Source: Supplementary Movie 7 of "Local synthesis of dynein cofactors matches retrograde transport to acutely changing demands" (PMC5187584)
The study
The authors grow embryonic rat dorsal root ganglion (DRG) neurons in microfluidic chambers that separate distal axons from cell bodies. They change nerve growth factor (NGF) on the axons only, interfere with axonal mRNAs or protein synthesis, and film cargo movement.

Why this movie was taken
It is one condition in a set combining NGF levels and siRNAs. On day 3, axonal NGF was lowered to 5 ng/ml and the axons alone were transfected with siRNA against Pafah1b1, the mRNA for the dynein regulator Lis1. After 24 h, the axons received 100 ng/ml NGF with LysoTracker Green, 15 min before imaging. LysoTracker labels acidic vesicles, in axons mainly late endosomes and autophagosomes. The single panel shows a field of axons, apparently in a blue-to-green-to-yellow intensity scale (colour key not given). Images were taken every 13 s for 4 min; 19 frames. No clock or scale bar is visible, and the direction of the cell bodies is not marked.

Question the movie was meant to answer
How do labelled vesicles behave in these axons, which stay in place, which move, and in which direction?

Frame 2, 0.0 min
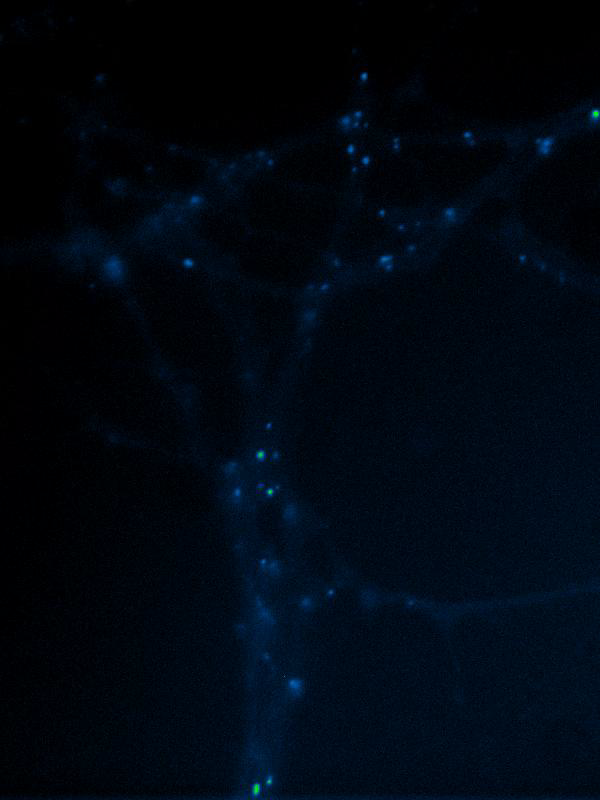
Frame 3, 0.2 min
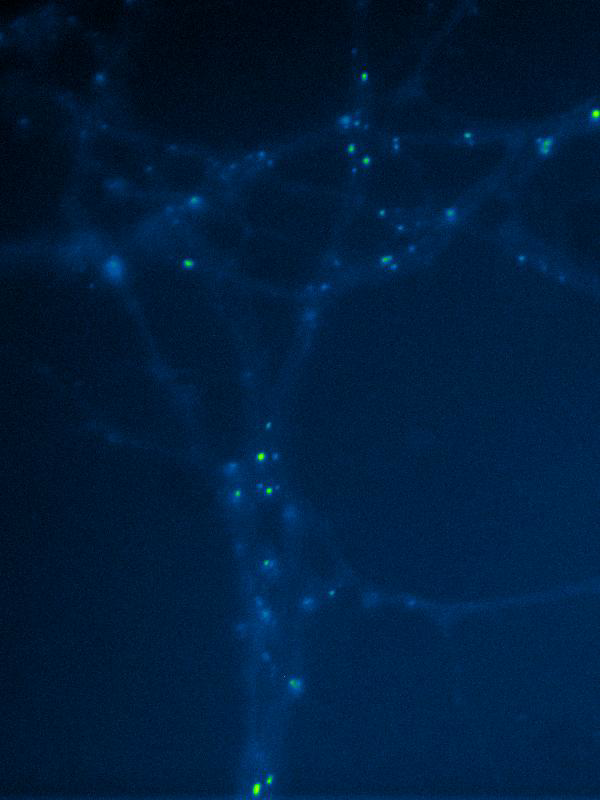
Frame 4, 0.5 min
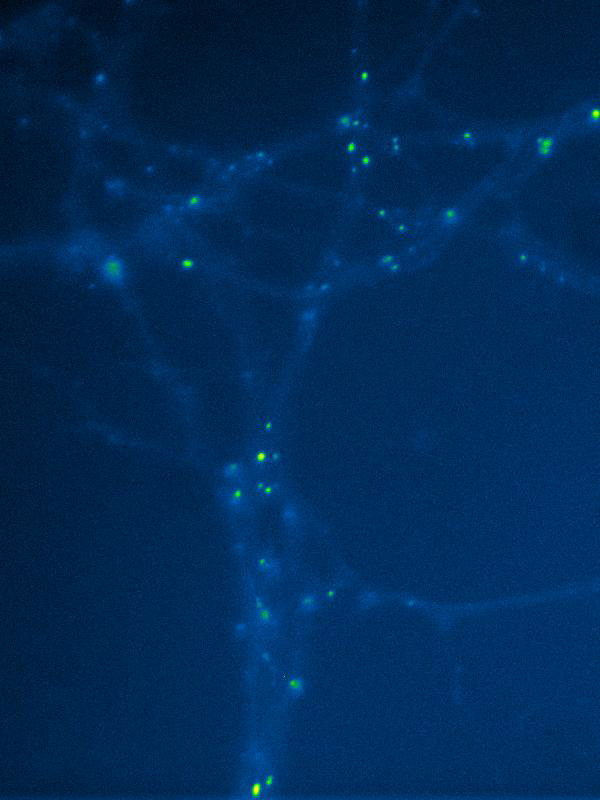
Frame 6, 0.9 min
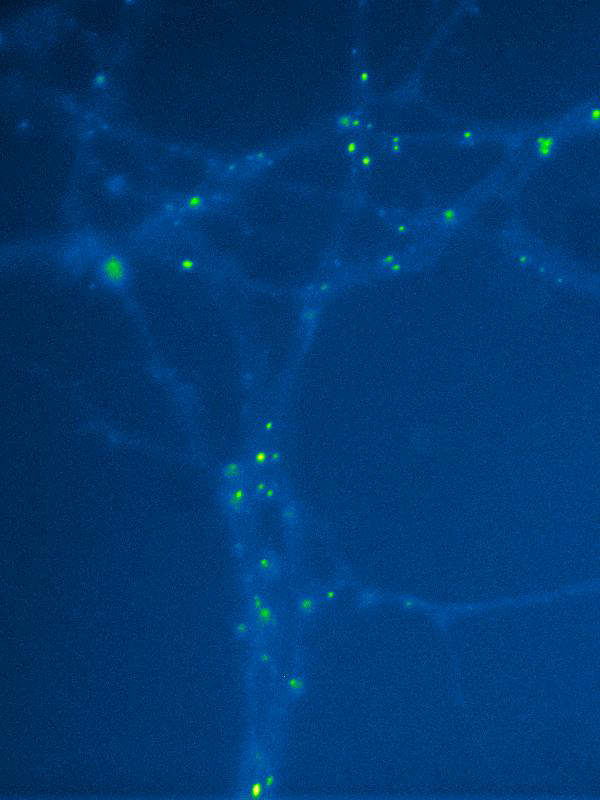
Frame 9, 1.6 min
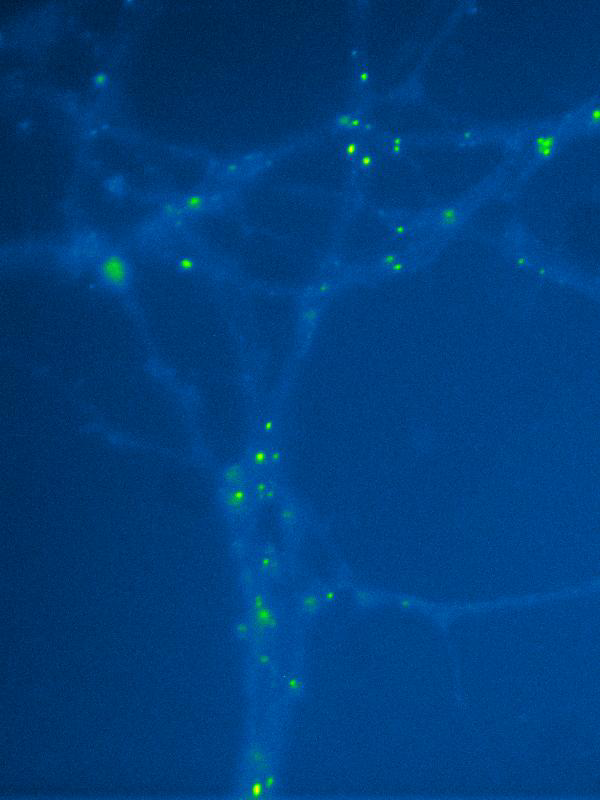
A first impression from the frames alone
Vesicles are stiller than in any condition without an NGF rise, as if NGF arrests cargo when new Lis1 cannot be made. In this movie nearly all acidic vesicles hold their sites while keeping enough acidity to retain LysoTracker. The figures in the notes are 97% frame-to-frame persistence and 84% long-occupied sites here, against 92% and 74% at baseline NGF and 85% and 59% with Pafah1b1 siRNA and NGF withdrawn. If Lis1 loss only prevented the NGF-driven increase, this field should resemble baseline or the siRNA field without NGF. It is instead stiller and close to NGF plus anisomycin. Inference: NGF may first release or remodel old dynein-adaptor complexes, or tether cargo, so that transport falls below baseline unless new Lis1 is translated. Each condition is a single field with a different layout, so sampling could also produce this order.

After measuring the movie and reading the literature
Below-baseline vesicle transport here is already reported
Acidic vesicles in these nerve fibres, given extra NGF while Lis1 mRNA is targeted, wander less than in the one baseline film (5 of 83 tracks against 25 of 84), but the paper already reports such a drop, and its graphs show fewer trips toward the cell body rather than a general halt.

The tests this claim needs, filming the same axons before and after NGF and rescuing Lis1, cannot be run on these files, and the mechanism offered (release of dynein adaptors, or tethering) is untested. The paper's own replicate data go against its stronger form.

The stillness itself is seen. After blank and rescaled frames are removed, 5 of 83 tracks wander more than 11 px in this movie, against 25 of 84 at baseline, 17 of 61 with the same siRNA and no NGF, and 9 of 146 with NGF plus anisomycin. The tracker also finds 20 of 52 and 25 of 62 in the NGF and no-NGF movies, so it detects movement. Drift and chance overlap are too small to matter.

Some measurements cut against it. Long-occupied-site intervals overlap between fields. For the brightest spots the siRNA/no-NGF field is as still as this one, and dim spots narrow the lead over baseline. Adding noise to the siRNA/no-NGF movie brings it level with this one, but leaves the baseline movie mobile. With one field per condition, I keep the baseline difference as a fact about two fields and do not rely on the difference from siRNA without NGF.

The source paper already reports the main result. It says the siRNA reduced retrograde particles 'below the baseline levels in the NGF-stimulated condition', citing this movie. In Fig 4, read by eye, stationary vesicles are 80.5% with siRNA and NGF and 79.3% with siRNA and no NGF, no real difference. Anterograde movement does not fall. Retrograde movement does: 6.7%, against 11.1% without NGF and 11.6% at baseline with the same siRNA. This is not an arrest.

One small point is left. In 4 of 4 blocks of new Lis1 (siRNA, anisomycin, emetine, CUGU LNA), the mean retrograde share with NGF is below that treatment's own baseline. Only the siRNA passes z 2 alone, and the contrast with NGF withdrawal is clear only for the siRNA (z 2.7, against 0.9 and 1.0). The paper's statement that knockdown prevents 'only induced changes' and its model figure leave the drop unexplained. That NGF makes old retrograde traffic need fresh Lis1 is inference, at about 25%.

The nearest outside paper I opened, PMC9025594, shows that cell-wide Lis1 loss lowers retrograde transport in DRG axons without any NGF step. The observation is therefore already in the source paper.

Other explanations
1. Field and contrast sampling. One field per condition, S8 a hazy dense bundle and S7 sparse and thin; noise added to S7 brings it level with S8; between-field SD of the stationary share is about 5-6 points, inferred from SEMs. About 75% as the main source of the S8-S7 gap. It does not remove the S8-S2 gap under the same noise test, though field choice could still contribute, and cannot explain the replicate Fig 4c result.
2. Simple loss of the NGF-driven increase plus a small siRNA effect everywhere. Same-siRNA baseline retrograde (11.6%, reported NS against naive) lies between naive and siRNA+NGF. The rest, 4.9+-2.1 points (z 2.4), is a cross-panel contrast not marked in the figure. About 45%.
3. Bright fixed spots or haze in S8 as the sole cause of S8 v S2: S2's gap survives fixed-number, fixed-SNR, noise and blur tests. About 10%.
4. NGF raises p150, which shares a dynein site with Lis1, so p150 without new Lis1 might displace it. Against: anisomycin and emetine should block both, yet point the same way. About 10%, untested.
5. Signalling endosomes draw off dynein. Against: QD-NGF retrograde transport also falls with Pafah1b1 siRNA (Fig 4d). About 10%, untested.
6. Loss of acidity: labelled spots persist, which argues against it; acidity itself was not measured.

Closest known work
Nearest: PMC5187584 (source, opened): same result, same movie, replicate fields. What is left as new is only the cross-panel comparison in novel_case.
PMC9025594 (opened, passages): nearest outside paper. Lis1 knockdown or a dynein-binding mutant reduces retrograde transport of LysoTracker organelles in adult DRG axons (reporting Pandey and Smith 2011) and of mitochondria; cell-wide loss, both directions reduced in number, no NGF step.
PMC5797476 (opened, passages): LysoTracker kymographs in Lis1-knockout DRG neurons; no NGF change in passages returned.
PMC10896695 (opened, keyword passage only): returned references only; abstract concerns dynein, dynactin and LIS1 imaging in human axons.
PMC7054680 (abstract only): IGF1R inhibition speeds signalling endosomes but does not alter lysosomes.
PMC6333918 (abstract only): late endosomes as axonal translation platforms.

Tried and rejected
Rejected as causes: drift and chance overlap (chance 0.4-4%), blank or rescaled frames, noise or blur for S8 v S2. Not rejected: contrast for S8 v S7. General arrest or tethering is not supported by published anterograde and stationary values. Pixel size is unknown, so 4 and 11 px are not calibrated to the paper's 1 and 3 um. Emetine movie S5 was not opened (five-movie limit). By-eye bar readings carry roughly half a point of error (my estimate).

